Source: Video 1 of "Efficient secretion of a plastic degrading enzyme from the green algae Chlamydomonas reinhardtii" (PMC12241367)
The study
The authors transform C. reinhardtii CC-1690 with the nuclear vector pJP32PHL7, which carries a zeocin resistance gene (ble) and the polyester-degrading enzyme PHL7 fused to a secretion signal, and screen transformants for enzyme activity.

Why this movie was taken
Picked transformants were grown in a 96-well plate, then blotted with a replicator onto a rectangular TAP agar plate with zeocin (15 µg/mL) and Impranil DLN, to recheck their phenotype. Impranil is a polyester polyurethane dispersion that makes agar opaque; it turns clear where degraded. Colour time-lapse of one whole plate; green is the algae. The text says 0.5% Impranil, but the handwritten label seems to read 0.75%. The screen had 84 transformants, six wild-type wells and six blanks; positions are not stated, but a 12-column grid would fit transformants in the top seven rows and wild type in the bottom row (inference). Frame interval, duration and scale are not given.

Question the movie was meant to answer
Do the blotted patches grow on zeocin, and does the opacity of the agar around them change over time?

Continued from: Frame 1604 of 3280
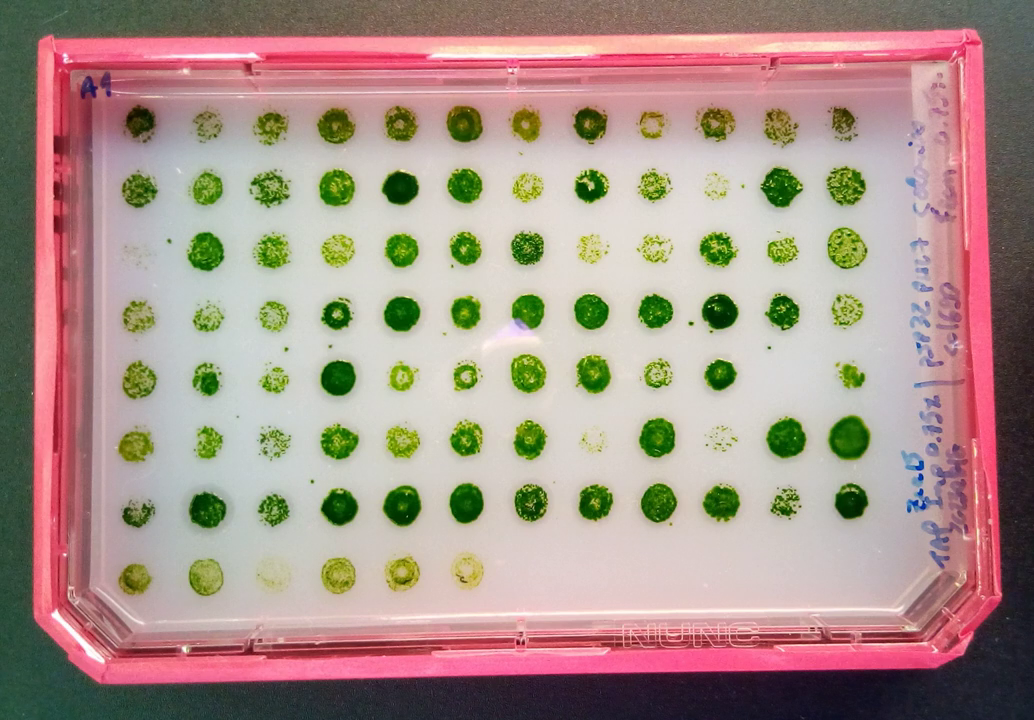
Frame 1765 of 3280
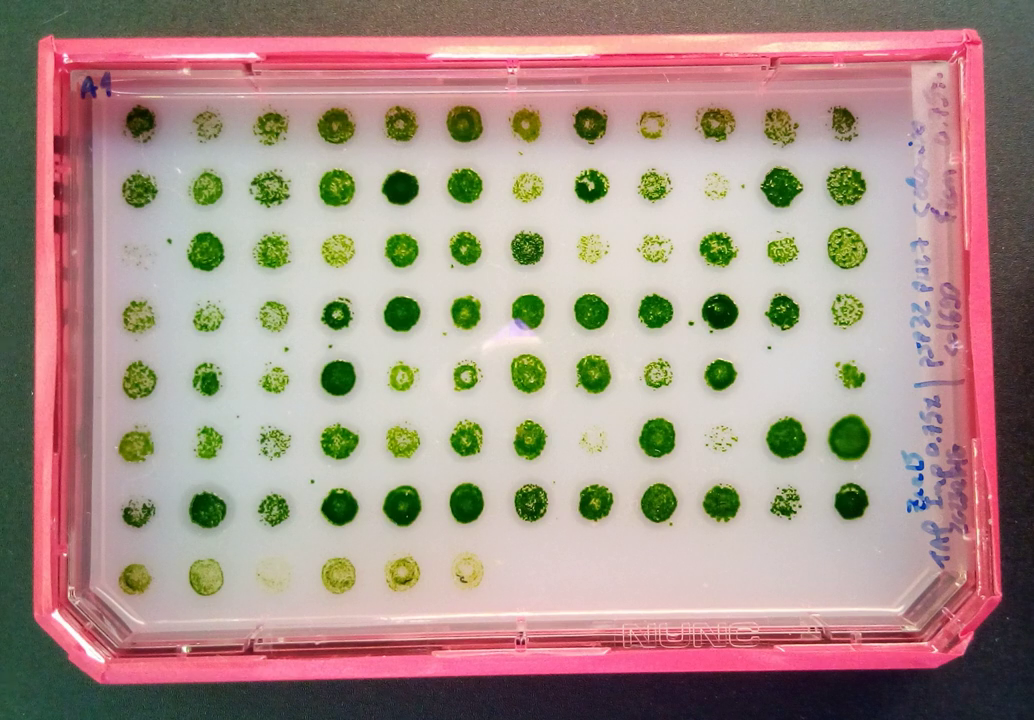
The plate's activity is shifting from growth to polymer breakdown. The ring around the second seventh-row patch deepens from about 5% to 7% and its edge begins to move outward, and margins strengthen around most other transformants, including dense patches in the fourth, fifth and seventh rows. The blanks and the presumed wild type show no such change. Steady deepening, with slight spread, favours secreted PHL7 diffusing through the agar over a fixed shadow.

The transformants are slowing but still grow: a typical patch gains about 10%, and microcolonies in the last third-row and left-column patches enlarge and narrow the gaps between them, while a speckled sixth-row patch barely changes. Shading within piled-up colonies and local loss of acetate or other nutrients could slow them, but sparse patches slow as well, so crowding alone does not explain it.

The presumed wild type is bleaching, losing about 6 to 17% of its absorption, as expected if zeocin-arrested cells are starting to die and break down chlorophyll. The blank fifth-row position remains empty.

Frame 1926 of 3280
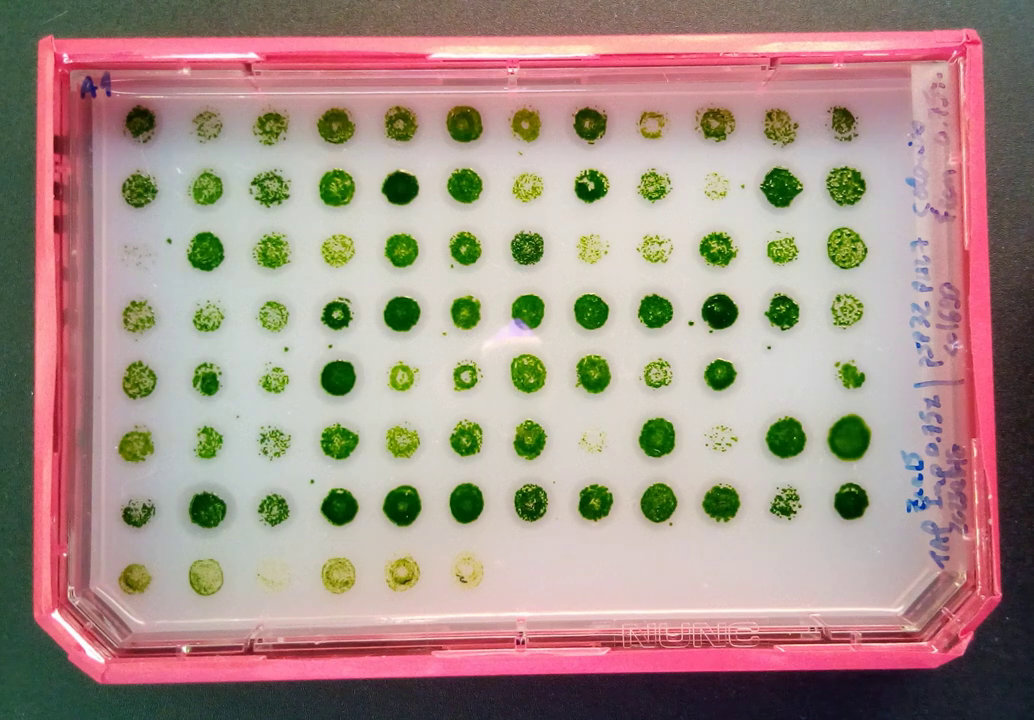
The clearest change is now in the polymer rather than the cells. The margin around the second seventh-row patch deepens to about 9% and reaches roughly 0.8 mm from the cells, taking the grid as 9 mm, and margins strengthen around most other patches while biomass rises by only a few per cent. This fits PHL7 accumulating outside the cells, diffusing beyond the footprint and thinning the Impranil so that it scatters less light. Enzyme can build up without new growth, so clearing would be expected to trail biomass.

A shadow explains this poorly, because some speckled, low fourth-row patches have stronger margins than the second-row leader, one of the densest patches on the plate, whose margin has hardly changed. That mismatch suggests that zeocin resistance and PHL7 output vary separately among transformants.

Microcolonies in the last third-row patch keep enlarging, so late growth is not quite over. The presumed wild type shows no margin and continues to bleach, by another 8 to 20%, but dying cells make it a weak control for living ones.

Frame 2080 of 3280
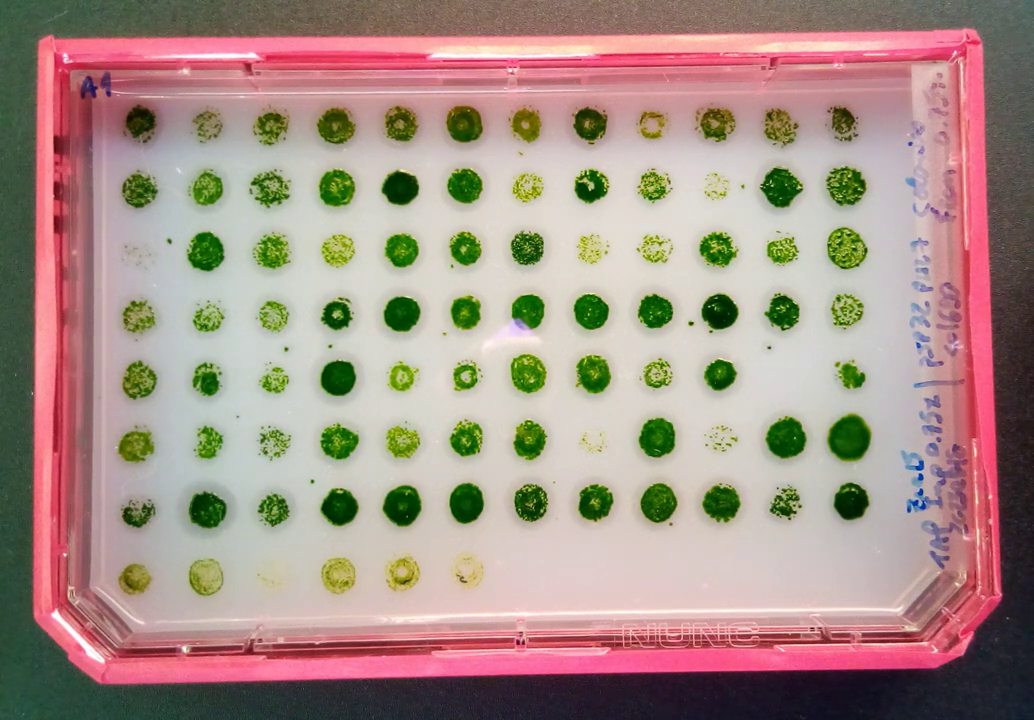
The PHL7 side of the system advances slowly but steadily. The margin around the second seventh-row patch deepens to nearly 11% and its edge lies about 1 mm from the cells, assuming 9 mm grid spacing, and margins also deepen around the dense fourth fifth-row patch and most other transformants. Outward spread with deepening is what a secreted, diffusing enzyme should produce. The slowness has a plausible cause: PHL7 was characterized as a PET hydrolase working at about 70 °C (PMC9303343), so it may run well below its peak at temperatures algae tolerate, although Impranil is a different polymer and need not share that optimum. Enzyme moving outward is also diluted, which would slow a clearing front.

The dense second-row leader still has only a faint, unchanging margin, which supports uneven PHL7 output among resistant transformants and argues that biomass alone does not thin the polymer.

Growth is nearly finished, with only a few late patches, such as the second in the third row, still gaining. The presumed wild type bleaches by a further 9 to 18%, and the blank fifth-row position stays empty.

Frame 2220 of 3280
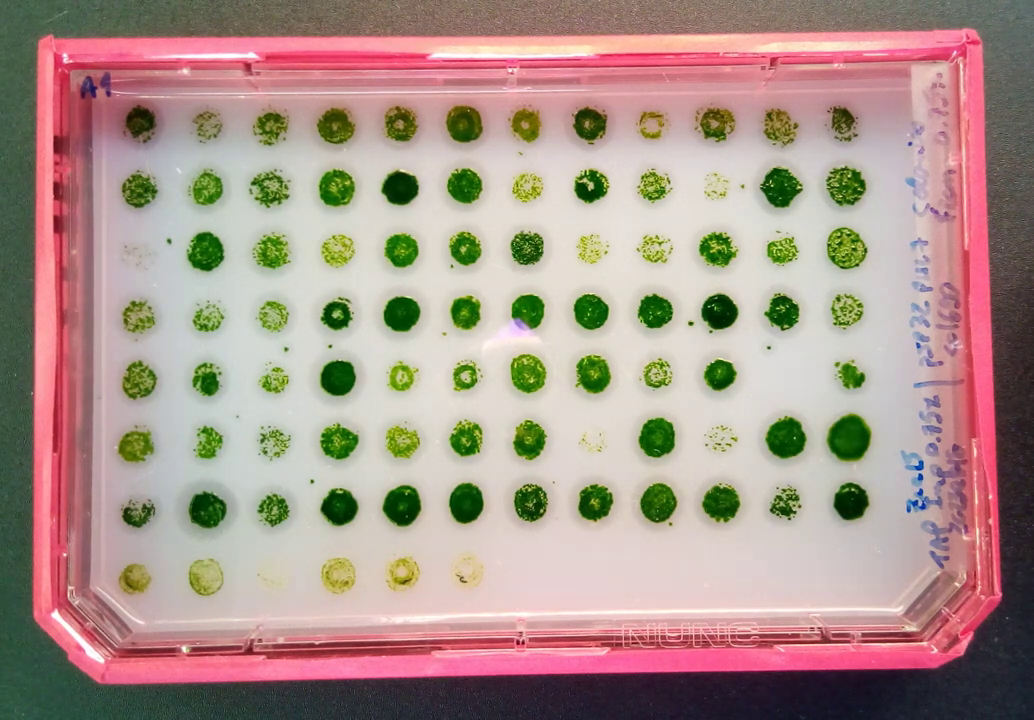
The polymer around the patches keeps thinning. The margin around the second seventh-row patch deepens to about 12% and reaches roughly 1.1 mm from the cells, assuming 9 mm grid spacing, and margins deepen around most other transformants, including the next-to-last sixth-row patch. Blank positions do not change, so the shift in overall brightness does not account for this.

The margins' shape supports an enzyme. The strongest surrounds its patch on all sides with a smooth outer edge, although the algal edge is uneven. Enzyme diffusing from many cells would smooth the boundary this way, whereas a shadow from side lighting should fall mainly on one side. Equally dense patches at the fourth to sixth seventh-row positions have much narrower, weaker margins, which fits differing PHL7 output, perhaps from transgene position or silencing. Nutrient uptake or moisture changes remain less likely alternatives.

The transformants have reached a plateau, with no clear gain in a typical patch and microcolonies still separate. The presumed wild type loses another 14 to 32% of its absorption, without any margin, and the blank fifth-row position remains empty.

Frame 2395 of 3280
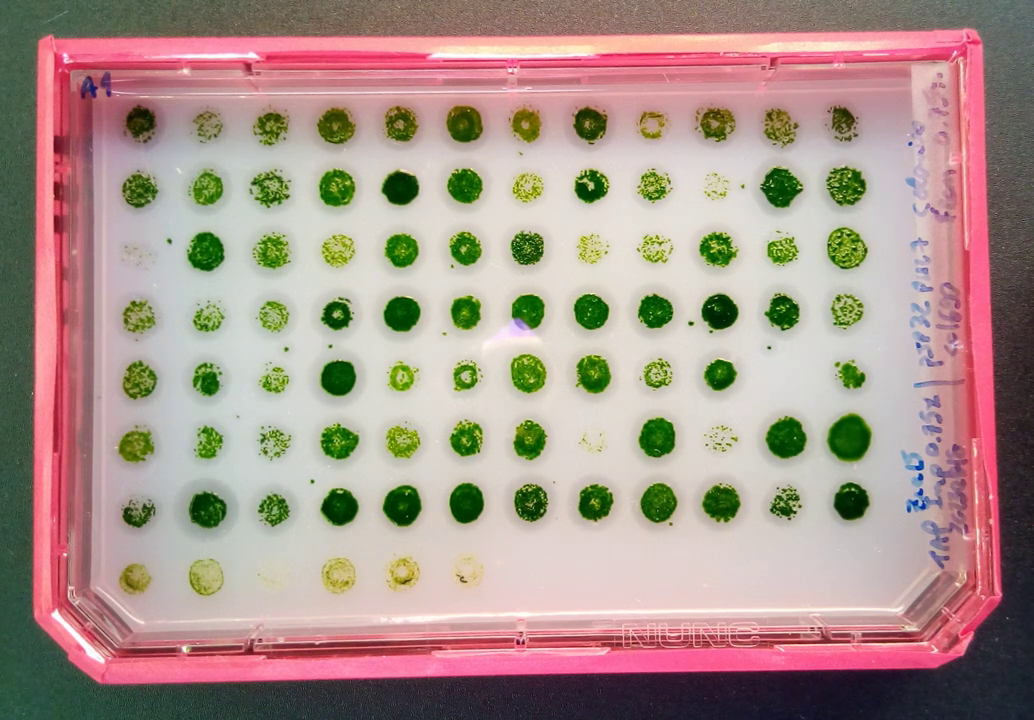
Biomass is steady while the polymer around it keeps changing. Margins deepen around most transformants, and the one around the second seventh-row patch extends a little farther, to about 1.3 mm from the cells if the grid spacing is 9 mm. Continued loss of Impranil without new growth fits enzyme that has already been secreted, or is still being secreted, by cells that are no longer multiplying visibly.

The seventh row supports separate control of growth and secretion. Its speckled next-to-last patch has a clear margin despite few cells, while the much denser patches at its fourth to sixth positions, like the second-row leader, have weak ones. Tiny off-grid colonies make the same point: the one below the next-to-last fourth-row patch, beside the blank position, has its own faint ring, whereas others of similar size have none. A few cells can therefore alter the agar visibly, so cell number is not the only limit on clearing; a difference in PHL7 output between clones is the likeliest reason.

The presumed wild type fades further and has no margin, and the blank fifth-row position remains empty.

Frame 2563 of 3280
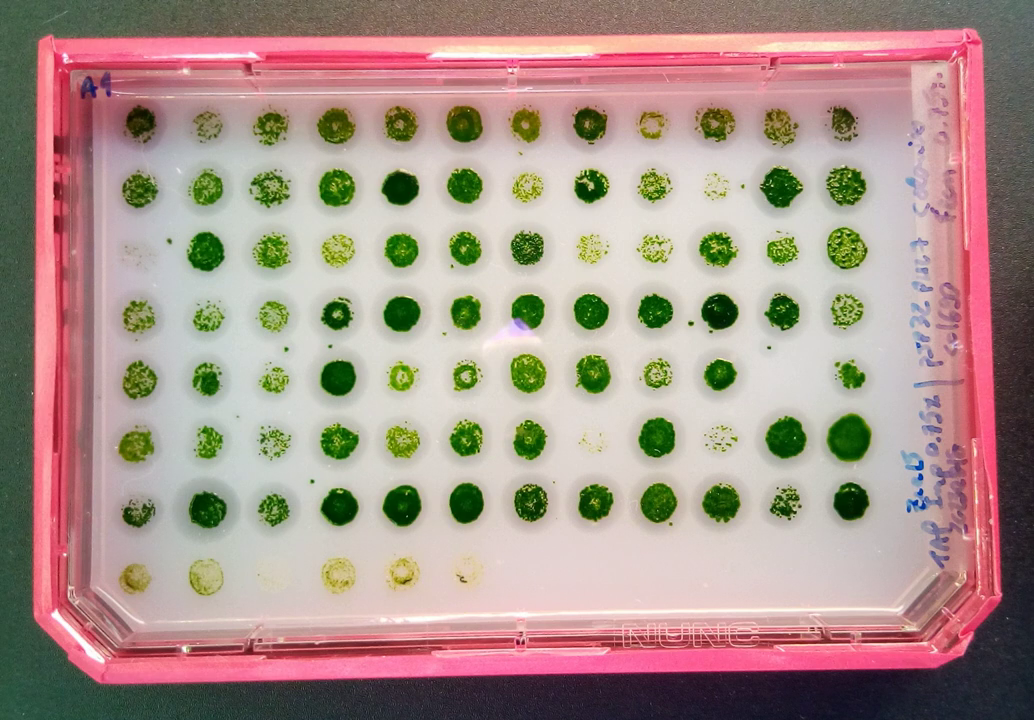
The secreted-enzyme side of the system is clearly advancing. Margins deepen around nearly every transformant, the typical one from about 4% to 5%, and the strongest, around the second seventh-row patch, reaches about 15% and extends roughly 1.4 mm from the cells if the grid is 9 mm. The zone farther from that patch darkens too, so PHL7 hydrolysis is both deepening in agar already reached and extending outward.

The sparse fourth-row patches near the left edge have distinct margins reaching beyond their scattered microcolonies, whereas the small ring-shaped patches in the fifth row show less. This again fits PHL7 output varying separately from cell mass.

The transformants add no clear growth, and gaps between microcolonies stay open. The presumed wild type is now straw-coloured after losing another 13 to 35% of its absorption, and its third patch is almost invisible. These patches were among the greenest early on, so the cells have gradually lost chlorophyll, as expected if zeocin-arrested cells slowly die.

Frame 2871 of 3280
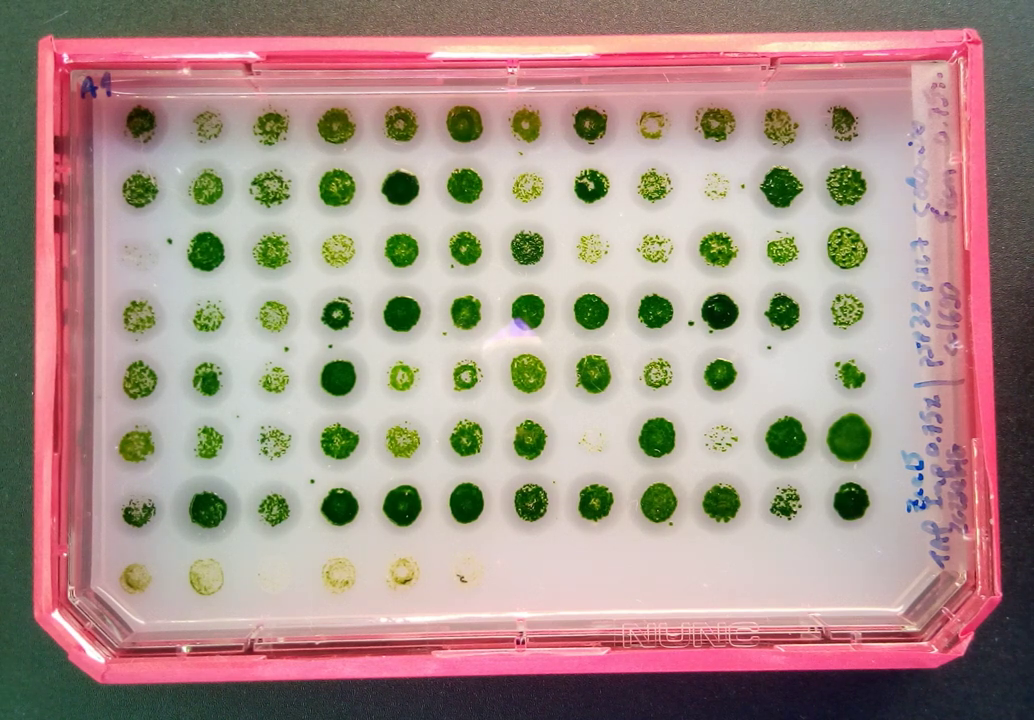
The PHL7-secreting transformants thin the Impranil around them more visibly than in any earlier interval. The typical margin deepens from about 5% to 7%, and outer edges advance: around the second seventh-row patch the halo reaches about 1.7 mm from the cells, assuming 9 mm grid spacing. The dense fourth fifth-row patch and the speckled fourth-row patches also gain, and the dense last sixth-row patch has an ordinary margin. The second-row leader and the dense fourth to sixth seventh-row patches still lag.

The halos remain partly cloudy rather than dark like the bench beneath the plate, so polymer loss is only partial. Each PHL7 molecule must cut many ester bonds before a particle stops scattering light, so opacity would fall gradually; if the label does read 0.75% Impranil, the heavier load would slow this further.

The transformants add no clear biomass, and the last sixth-row patch becomes somewhat paler, possibly from ageing or nutrient loss, although haze on the lid cannot be excluded. The presumed wild type keeps bleaching, by another 19 to 37%, with no regreening to suggest that resistant survivors are taking over.

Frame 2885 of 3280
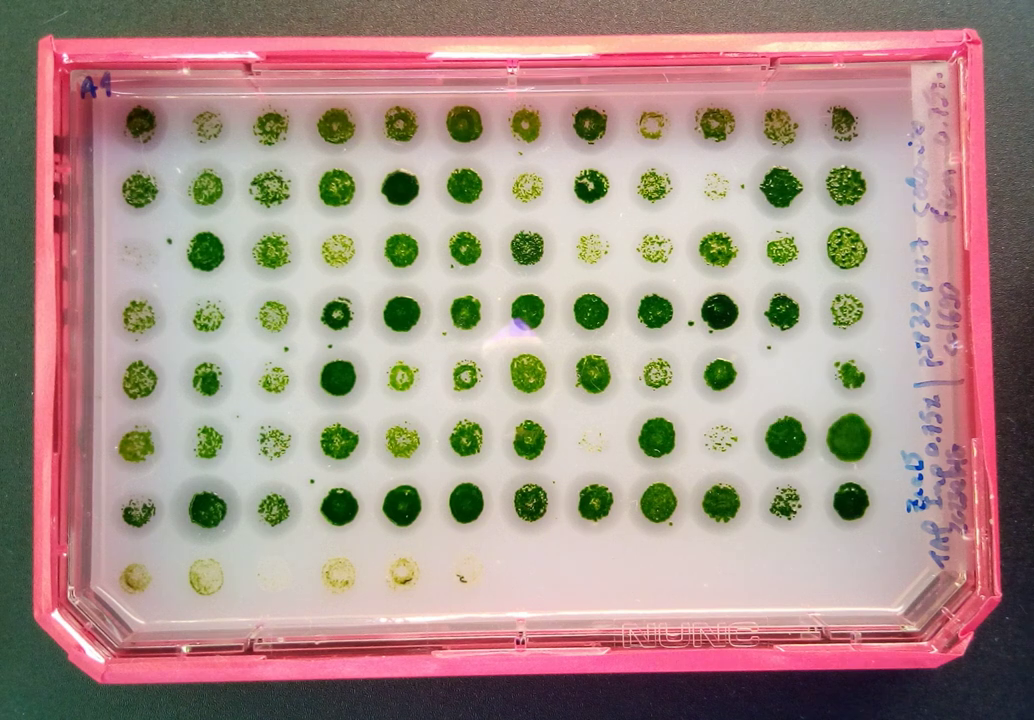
The transformants and the polymer show no lasting change over this short interval, so neither cell division nor PHL7 hydrolysis has advanced enough to resolve. Microcolonies stay separate, and the halos around the second seventh-row and dense fourth fifth-row patches keep their width and depth. Several right-hand patches, most obviously the last two of the sixth row, pale briefly and then recover. Chlorophyll could hardly be lost and rebuilt that evenly and quickly across separate transformants, so this is probably glare rather than stress.

Stable halos over so few frames fit Impranil loss that is effectively irreversible but slow, and at the recent rate little further clearing would be expected. The blank fifth-row position and the presumed blanks remain uniformly milky, which ties the halos to the presence of cells. The presumed wild type stays straw-coloured, with no sign of recovery.

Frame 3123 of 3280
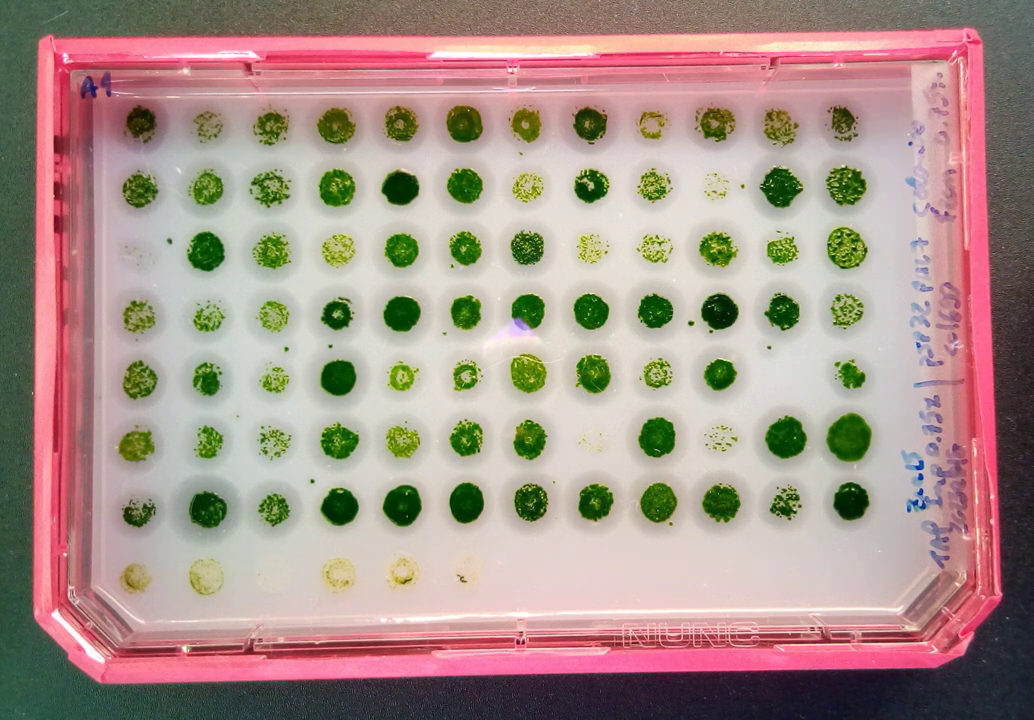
The transformants hold a plateau in visible biomass, while loss of Impranil around them continues. The typical margin deepens slightly, and the halo around the second seventh-row patch, still the widest, spreads to about 2 mm from the cells if the grid is 9 mm. Specks in the left-hand fourth- to sixth-row patches stay separate, and the yellowish seventh fifth-row patch pales a little, perhaps from ageing.

The extent of clearing follows cell mass only loosely. Thin, speckled fourth-row patches have halos reaching well past their cells, while the second-row leader and the dense fourth to sixth seventh-row patches have weak ones. Because those patches are alive and growing on zeocin, they are better internal comparisons than the failed wild type, and they argue against nutrient uptake or moisture as the general cause. Differing PHL7 secretion remains the likeliest explanation. Enzyme merely carried over with the blotted culture is hard to square with halos that appear late and are still expanding.

The presumed wild type fades by a further 13 to 34%, with no resistant colonies emerging.

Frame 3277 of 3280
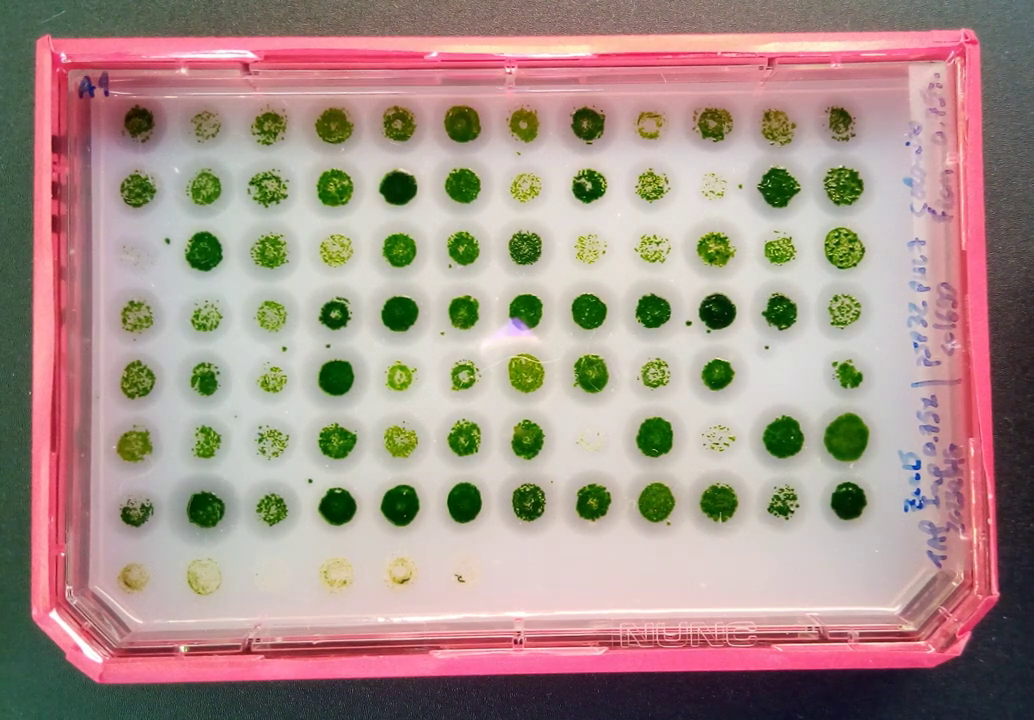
The cells hold steady to the end while the polymer keeps thinning. No biomass is added and gaps between microcolonies stay open, but margins deepen again around nearly every transformant, the typical one from about 7% to 9%. The halo around the second seventh-row patch is now about 19% darker than distant agar and reaches roughly 2.2 mm from the cells, assuming 9 mm grid spacing. A brief paling of many patches early in the interval recovers fully and is probably glare or lid moisture, not stress.

Most transformants grew, as expected if Ble protects them, while the presumed wild type greened early and ends straw-coloured to almost colourless. Opacity fell around all the well-grown transformants but not around the presumed wild type or blanks. PHL7 secreted by living cells is the likeliest cause, because halos appeared only after biomass had built up, then spread smoothly outward as growth stopped. Enzyme carried over at blotting fits that timing poorly.

The dense second-row leader and the fourth to sixth seventh-row patches have the weakest halos for their mass, so they probably keep *ble* but secrete little PHL7. An enzyme assay or a zeocin-resistant line lacking PHL7 would be needed to confirm this.

